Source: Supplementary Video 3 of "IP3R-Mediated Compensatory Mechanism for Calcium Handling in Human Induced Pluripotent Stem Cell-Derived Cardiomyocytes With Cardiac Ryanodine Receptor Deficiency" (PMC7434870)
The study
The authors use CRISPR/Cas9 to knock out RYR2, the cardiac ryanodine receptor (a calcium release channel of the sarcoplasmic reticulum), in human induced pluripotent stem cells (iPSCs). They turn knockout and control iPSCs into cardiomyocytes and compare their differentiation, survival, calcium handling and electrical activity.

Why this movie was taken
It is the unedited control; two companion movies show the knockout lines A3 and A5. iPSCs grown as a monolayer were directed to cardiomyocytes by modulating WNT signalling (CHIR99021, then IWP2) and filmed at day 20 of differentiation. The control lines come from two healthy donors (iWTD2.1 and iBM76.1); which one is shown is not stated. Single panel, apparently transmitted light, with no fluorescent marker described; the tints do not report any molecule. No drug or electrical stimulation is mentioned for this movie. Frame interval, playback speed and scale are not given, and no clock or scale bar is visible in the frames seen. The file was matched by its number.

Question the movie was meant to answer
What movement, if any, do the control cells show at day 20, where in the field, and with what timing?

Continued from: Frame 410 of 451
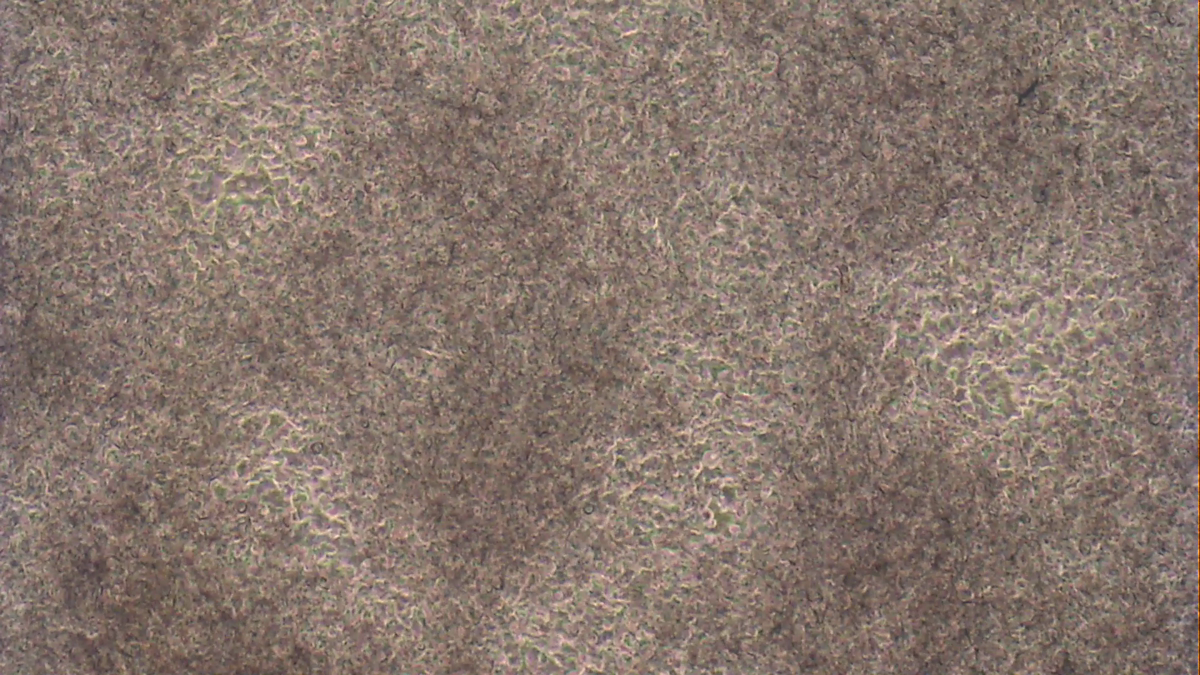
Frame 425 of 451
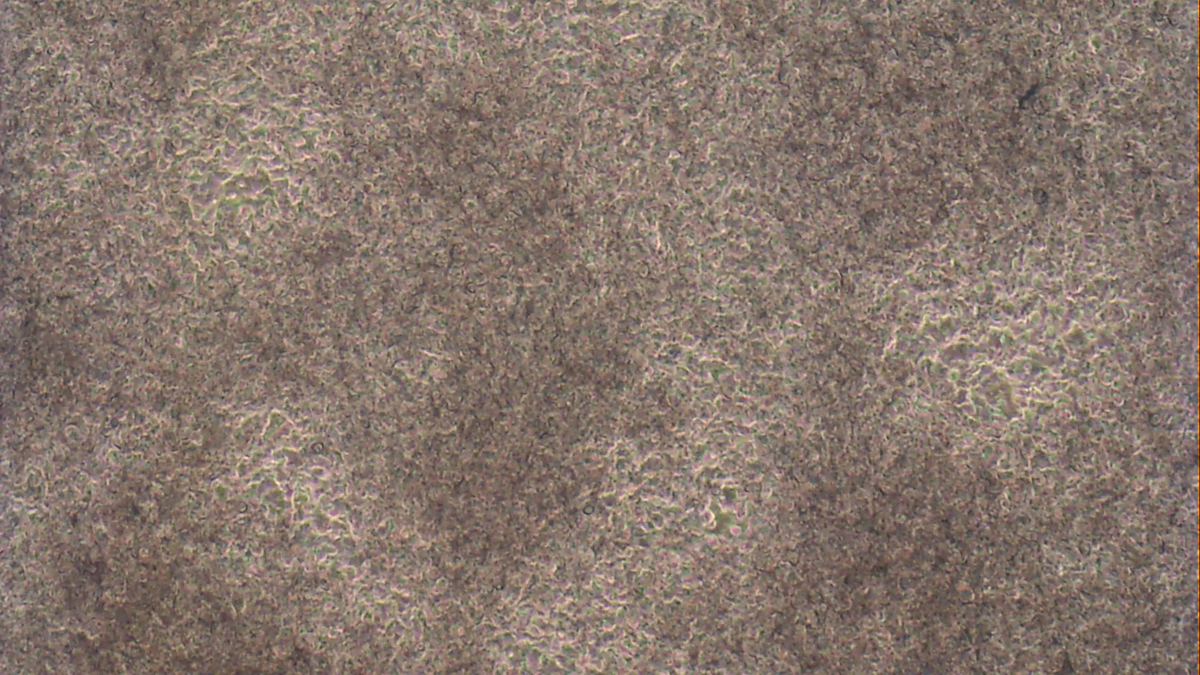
The sheet completes its ninth relaxation and rests. The displacement left at 410 is mostly gone by 413, and the tissue is nearly still by about 416. As it recoils, the curved cell outlines beside the central strand lose their sharp relief and the strand shortens to its compact form. From 417 to 425 the pattern barely changes, and all the islands are back in their resting places.

SERCA and the sodium-calcium exchanger would be lowering the calcium that entered and was released through RYR2, so myosin detaches and elastic attachments restore the resting shape. Recovery involves separated sites together, as the contraction did.

This is the ninth complete contraction, each about 23 to 25 frames long and beginning 44 to 46 frames after the one before. Repeated, directed and uneven displacement with return to one shape establishes spontaneous, regular beating; focus change does not explain it. Calcium itself is not seen, so the intracellular steps remain inferred.

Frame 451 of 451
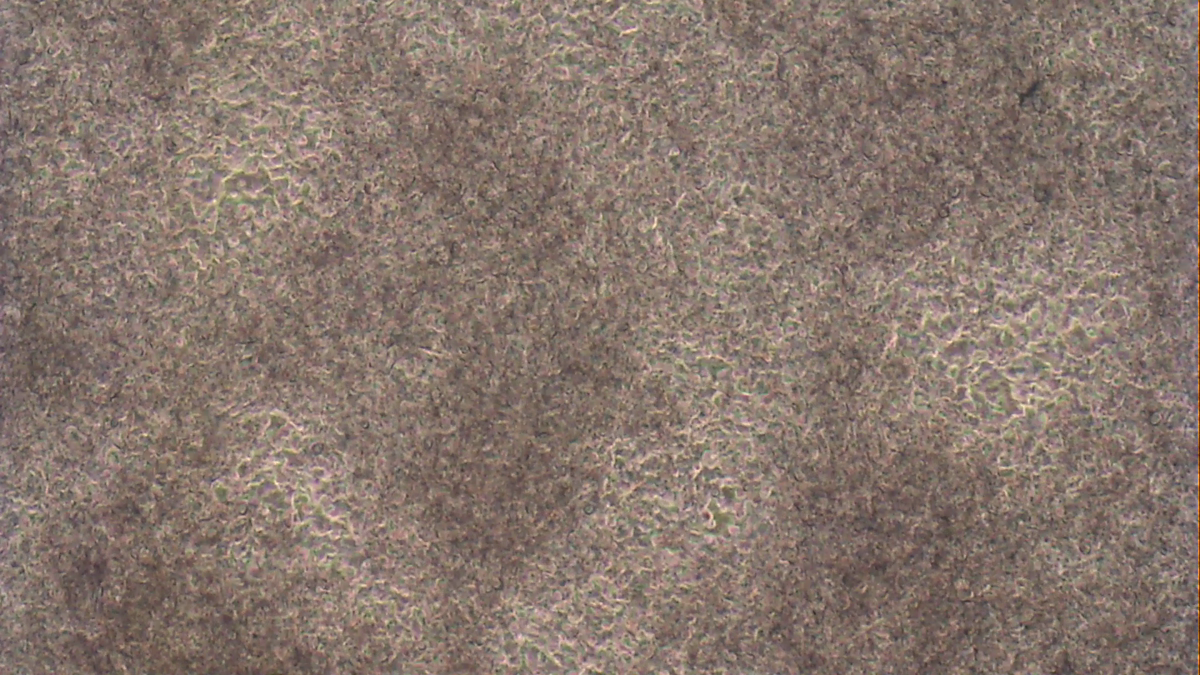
The sheet rests until 438, then makes a tenth contraction that the movie cuts off. At 439 the field steps toward the pale island below the central strand, and the pull is greatest at 441 to 444, with softened texture in the dense tissue. It reverses through rest near 446. By 451 the tissue is close to its furthest displacement in the opposite direction, the strand is drawn into finer streaks and an arc of outlines stands out beside it.

L-type entry and RYR2 release have probably reactivated myosin in coupled cells, followed by the same uneven balance in which tissue around and below the strand is stretched. Some islands may be pulled passively in either phase. The last recoil is not recorded.

The onset comes 46 frames after the one at 393, so the rhythm holds to the end. The sequence of two opposite swings also recurs unchanged, with similar distances, which indicates that neither the pattern of activation nor the stiffness of the sheet altered noticeably over the movie. The rate in seconds, and calcium itself, remain unmeasured.

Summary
The control sheet beats spontaneously and regularly. The movie opens in the tail of one relaxation and then shows ten contractions, starting near frames 28, 74, 120, 165, 210, 256, 302, 347, 393 and 439; the last is cut off. Each beat has two opposite swings. Within about 4 frames almost all the visible tissue is pulled toward the pale island below the central strand. It crosses its resting position about 7 frames after onset, is drawn the other way until about 13, and is back at rest by about 24. The sheet then stays still for some 20 frames in its original shape.

In such cells, known from other work, L-type calcium entry triggers RYR2 release, myosin shortens the cell, and SERCA and the sodium-calcium exchanger clear the calcium. The fast onset and slower recovery fit this cycle, although calcium was not imaged.

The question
The movie answers it well for movement, place and relative timing. Beats come every 45 to 46 frames on average, with a scatter of under one frame, less than the two frames between new camera images. Movement involves the whole field: typically about a quarter of one percent of its width in the first pull and a sixth in the second, reaching half a percent in places. It is directed, uneven and reversible, which excludes refocusing or compression as the cause, and tissue near one edge stays almost still while the rest swings, which excludes a simple shift of the dish. All regions start within about two frames, too close together to resolve propagation. Rate in seconds and absolute distance cannot be read.

The companion knockout movies also show rhythmic movement, so beating alone does not report RYR2. This agrees with mouse stem-cell cardiomyocytes, where loss of RYR2 slowed spontaneous beating without abolishing it [PMC6042741]. Rates should not be compared between movies without known frame intervals.

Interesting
First, the tissue swings past its resting position in every beat. A contraction followed by simple recoil would not do that. Regions probably pull at different times or with different persistence, and because the field widens slightly during the second swing, some of that pull probably comes from outside the view. The reversal is certain, its cause is not. Wider-field motion tracking with simultaneous calcium imaging would separate late activation from passive stretch.

Second, the strain map is nearly identical from beat to beat. In the first pull, cells along the strand, in the pale island below it and on the far side of the large pale island crowd together by up to about one percent in area, while tissue beyond the dense region stretches. Later the area below the strand stretches instead. Other spontaneous sheets contract from several sites, with probable passive stretch near the centre [PMC7511828]. Troponin T and fibroblast staining of the same field, with traction-force mapping, would test whether muscle content or attachment sets the pattern.

Third, dark, rounded shapes stand out in the dense tissue and beside the large pale island during the first pull and fade at rest, and texture stays altered through both swings. Cells there may thicken, tilt or lift, adding vertical motion. This is tentative, since refraction alone can change their look. Fast confocal imaging of membrane-labelled cells, with and without a myosin inhibitor such as blebbistatin, would show it.

